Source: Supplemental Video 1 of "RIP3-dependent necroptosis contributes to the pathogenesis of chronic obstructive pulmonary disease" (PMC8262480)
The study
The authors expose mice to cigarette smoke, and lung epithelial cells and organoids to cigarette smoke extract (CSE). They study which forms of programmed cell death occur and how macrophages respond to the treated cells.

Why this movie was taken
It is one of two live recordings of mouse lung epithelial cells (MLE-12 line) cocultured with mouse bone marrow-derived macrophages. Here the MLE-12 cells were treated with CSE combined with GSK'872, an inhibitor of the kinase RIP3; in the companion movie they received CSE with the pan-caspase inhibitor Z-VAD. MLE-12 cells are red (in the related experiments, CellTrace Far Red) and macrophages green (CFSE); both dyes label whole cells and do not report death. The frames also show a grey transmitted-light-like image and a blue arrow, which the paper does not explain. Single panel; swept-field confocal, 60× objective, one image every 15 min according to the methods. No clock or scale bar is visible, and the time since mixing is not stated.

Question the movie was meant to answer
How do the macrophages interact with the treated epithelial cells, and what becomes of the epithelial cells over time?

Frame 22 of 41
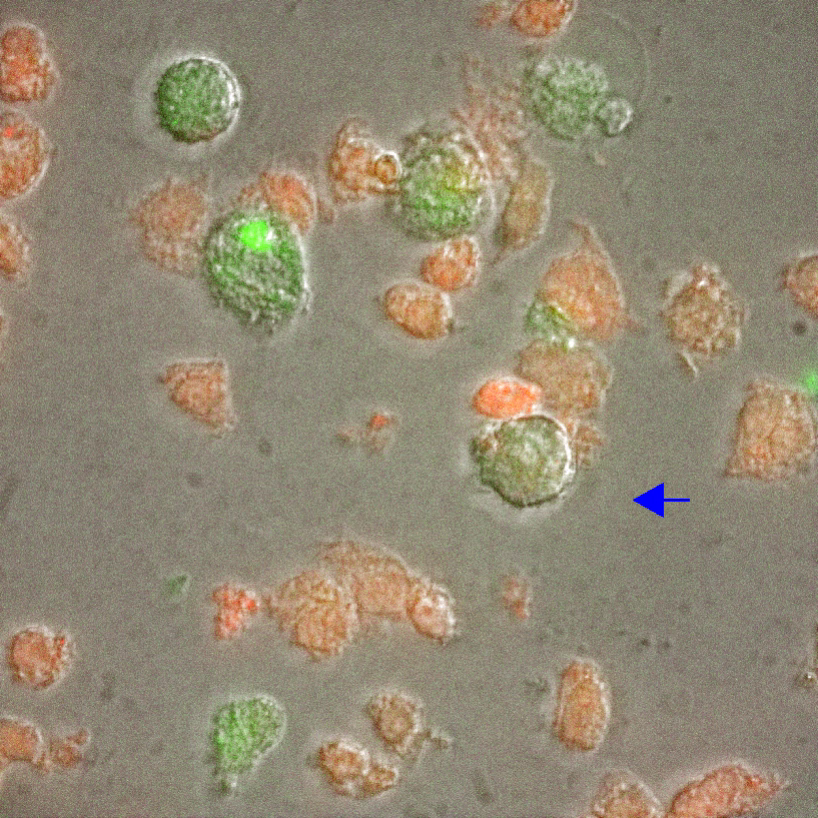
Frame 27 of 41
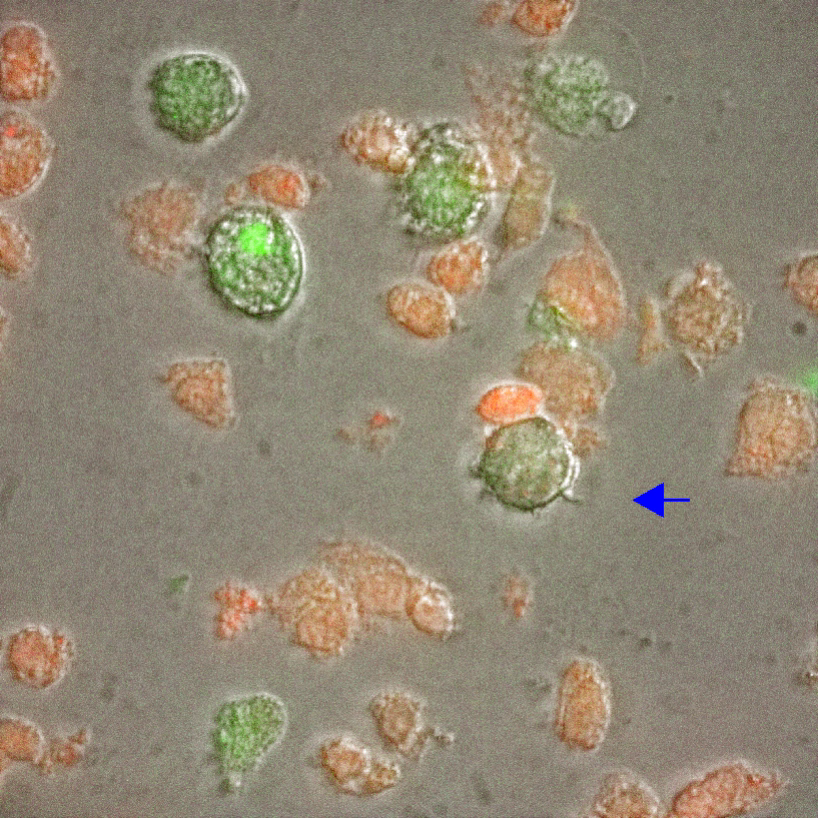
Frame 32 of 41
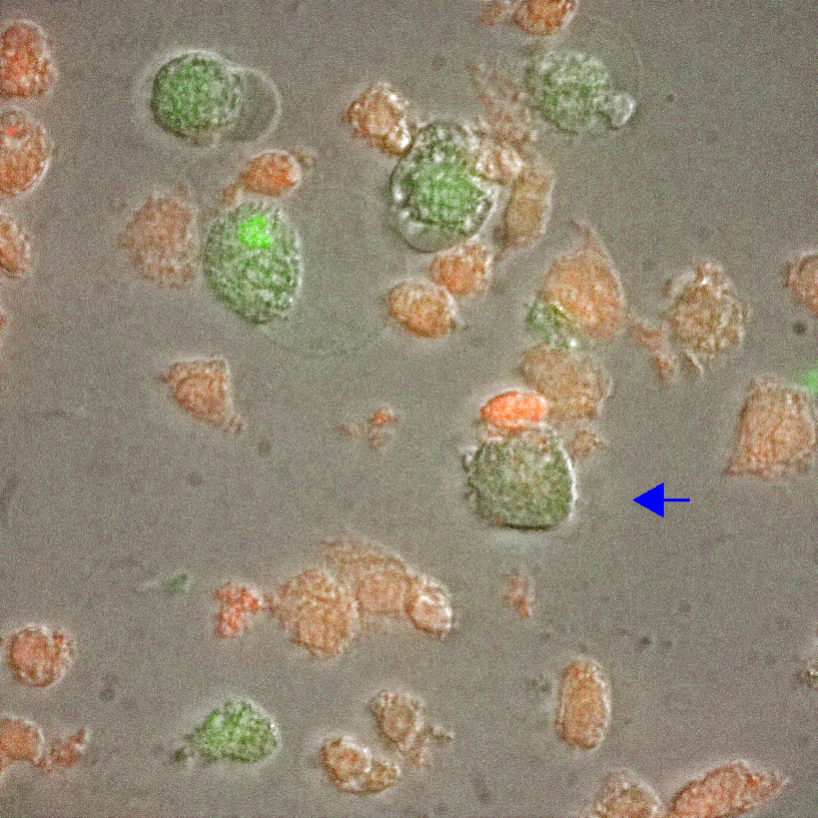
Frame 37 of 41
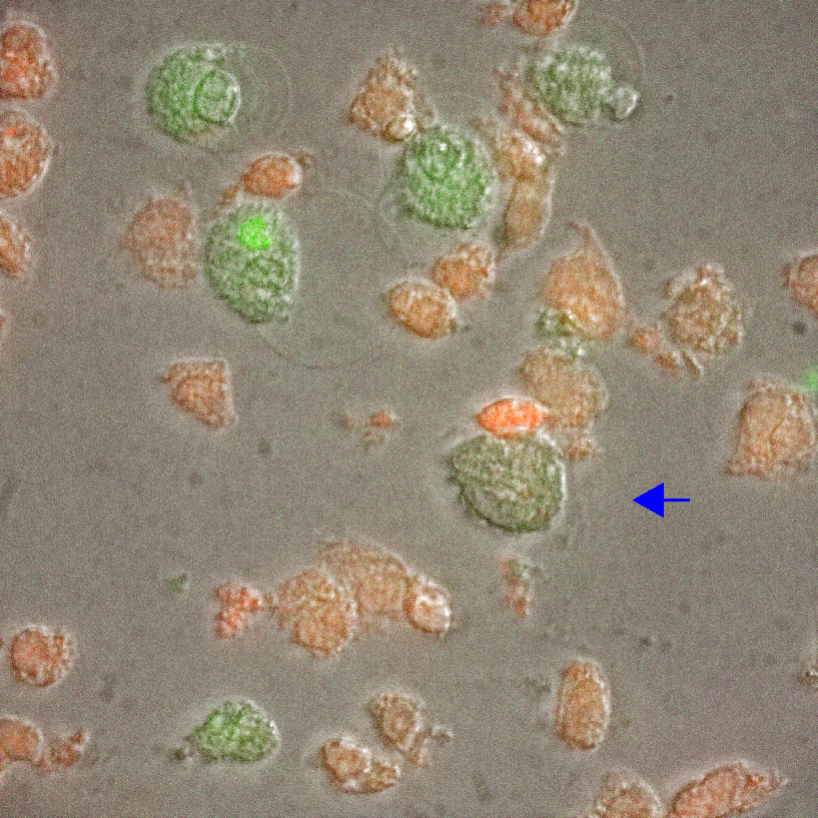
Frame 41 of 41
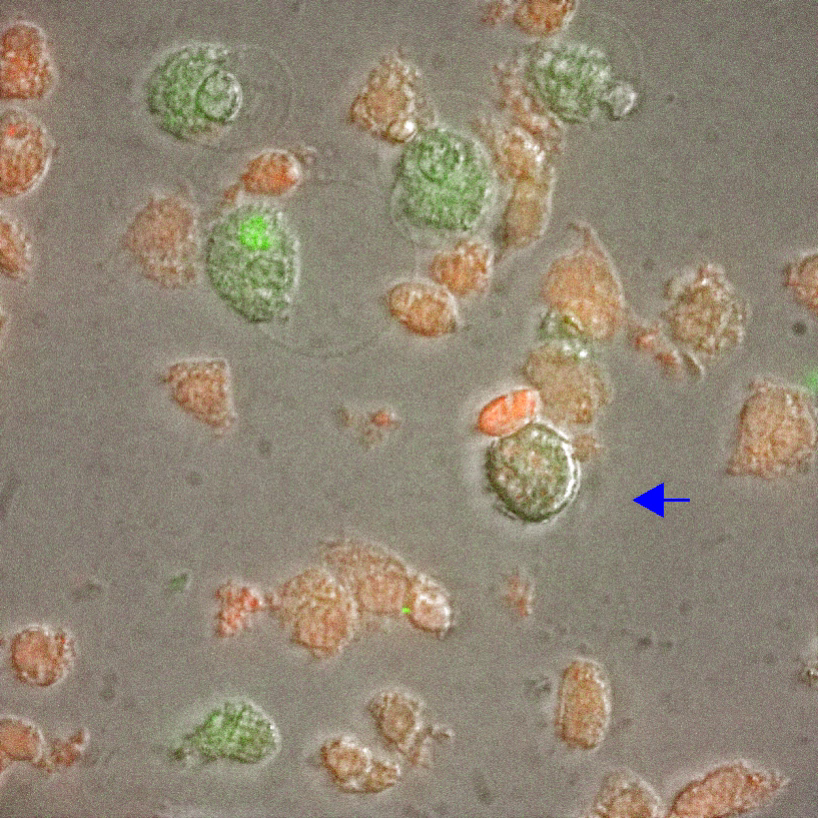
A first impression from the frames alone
Two-step failure: a bleb that excludes labelled protein, then suddenly fills and empties. Seen: the round macrophage's bleb enlarges while nearly free of CFSE (frames 30-34). At frame 35 CFSE fills it as a haze, and by frame 36 it is a pale shell. The central macrophage's blister is also clear at frames 32-34, holds faint label at frame 35 and pales afterwards. Knowledge: CFSE is bound mainly to proteins, so a clear bleb contains water and small solutes but little cytosolic protein. Inference: a sieve, such as the cortex or a narrow neck, or a separate swollen compartment, first divides bleb from cytosol. That barrier fails within about one image, just before contents are diluted or lost. This implies a stage lasting about an hour in which water entry precedes protein escape, and which might be rescuable.

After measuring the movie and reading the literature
Dying macrophage's blister stays dim, fills, then fades
In one dying macrophage clearly, and a second weakly, of five that burst across two movies, a blister held little fluorescent label for about three images, gained some over one or two images and then faded; why it did so was not tested.

The decisive tests cannot be run: the movie has no z-stack, no membrane, actin or death dye, and 15-minute sampling. One test that could be run went against the reading. If label merely moved from body to bleb, total green should stay level; in the round macrophage it rises 1.6-fold at frames 34-36 and returns.

What is seen is a real sequence in few cells. Of five macrophage ruptures in two movies, one clearly and one weakly show a dim bleb that brightens and fades. In the round cell the bleb holds 0.14-0.19 of the body's label at frames 31-33, 0.33 and 0.37 at 34-35, and 0.10 at 41. The central cell has a one-frame peak, 14.0 between 9.4 and 8.0. One rupture in the Z-VAD movie shows a labelled shell that fades, without an established dim stage. Two others here show only a pale shell, one within a single interval of having no bleb. So 'sudden' and 'about an hour' are not general features.

The low label is not how every protrusion looks: another macrophage's protrusion held 0.39-0.68 of its body's label, even when equally dark in the grey image. That is one cell. Against exclusion, slight refocus is possible: grey texture dips, and the arrowed macrophage also brightens at 35-37, though other references do not jump. The dim bleb is darker than medium and loses that contrast by frame 36, which argues against a content of water and small solutes alone. In the Z-VAD cell the body box loses label as well.

The likeliest account, at about 0.6 for the two cells, is ordinary lytic death with ballooning before soluble protein mixes and leaks. A sieve or neck at the bleb base is an untested mechanism, as are water entry and permeabilisation. CFSE brightening, flattening and phototoxicity remain open.

The coculture is shown in Figure 5 and Supplemental Figure 3, both opened; with the text they report engulfment and digestion, not macrophage death. The nearest paper opened, PMC6294780, already shows swelling and ion entry before protein release in the same cell type. PMC10987646 shows balloons lost on rupture, and PMC9754625 shows glycine keeping balloons in cells already non-viable, against the rescue idea. What is left as new is one clear label-poor balloon lasting about 45 minutes. Fast z-stacks with a membrane dye, a pH-insensitive protein and propidium iodide would settle it.

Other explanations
1. Focus or thickness: early bleb thin or outside the CFSE plane, body and bleb later flattening into it. For: total green and body disc (+38%, frames 32-35) rise together; grey texture dips; arrowed cell also brightens at 35-37. Against: bleb rim sharp at 31-34; central cell core, left cell, bottom cell and epithelial references do not jump; rough geometry predicts a ratio near 0.5 (inference). About 0.25 as main cause; probably contributes.
2. CFSE brightening by pH or dilution at permeabilisation (dye property is established knowledge; its action here is untested). For: the 1.6x transient. Against: the inner bleb box gains 2-3 fold, more than the cell; central core flat (44.3 to 44.8). About 0.1 alone; may contribute.
3. Swollen internal compartment that bursts. For: a round inner vesicle at the bleb base from frame 34. Against: outer rim continuous with the cell outline. About 0.1.
4. Display, crosstalk or bleaching. Against: total stable to k; background stable; with k = 0.8 the tabulated bleb values become about 3.9 at frame 31 and 15.8 at 35 (arithmetic). Note the epithelial green-on-blue slope is 0.78, so absolute values near organelles are uncertain. Under 0.05.
5. Phototoxicity as the trigger: compatible with all the above; not testable without an unilluminated control.

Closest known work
Nearest: PMC6294780 (opened passages). Mouse BMDMs in pyroptosis swell by up to 50% from about 13 min before Sytox Green entry, Ca2+ entering earlier, then rupture and release proteins; balloon-like blebs appear with loss of integrity in pyroptosis and necroptosis. Same: cell type, swelling before protein loss. Left as new: a label-poor bleb that later gains label, lasting about 45 min, in 1 clear and 1 weak cell.
PMC10987646 (opened passages): BMDM ferroptosis; ion flux, swelling and ballooning, limited NINJ1 lesions, then rupture; balloons are lost in wild type, kept without NINJ1. Differs: protein inside the balloon is not followed in the passages read.
PMC9754625 (opened passages): glycine holds pyroptotic macrophages ballooned, but viability is already lost; necroptosis was not protected. Close to the proposed glycine test and against 'rescuable'.
PMC10611922 (header and introduction passages only; abstract): soluble proteins leave pyroptotic cells, organelles remain.
Not opened, search abstracts only: PMC7817837, PMC13083957 (blebs differ in content from cytoplasm), PMC6391022 (germ-cell blebs fill by cytoplasm without volume gain).

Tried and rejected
One-frame filling at 35: rejected, 14.0 of 16.8 is reached at 34. Emptying by 36: rejected. Pure redistribution of label: rejected, total rises 1.6x. Complete exclusion: not shown, 5.4-7.5 against a background spread of 2.0-3.0. Water-only bleb: not supported, it is phase-dark. General hour-long stage: not supported, absent within sampling in the left cell; the upper cell has a small dim round bleb at frame 13 that I did not measure. 'The body keeps its label' as a rule: narrowed to the round cell (body box 40.1 to 34.3, frames 30-41) and central cell; the Z-VAD cell's box loses over half. Arrowed cell as a quiet reference: withdrawn, it brightens at 35-37.

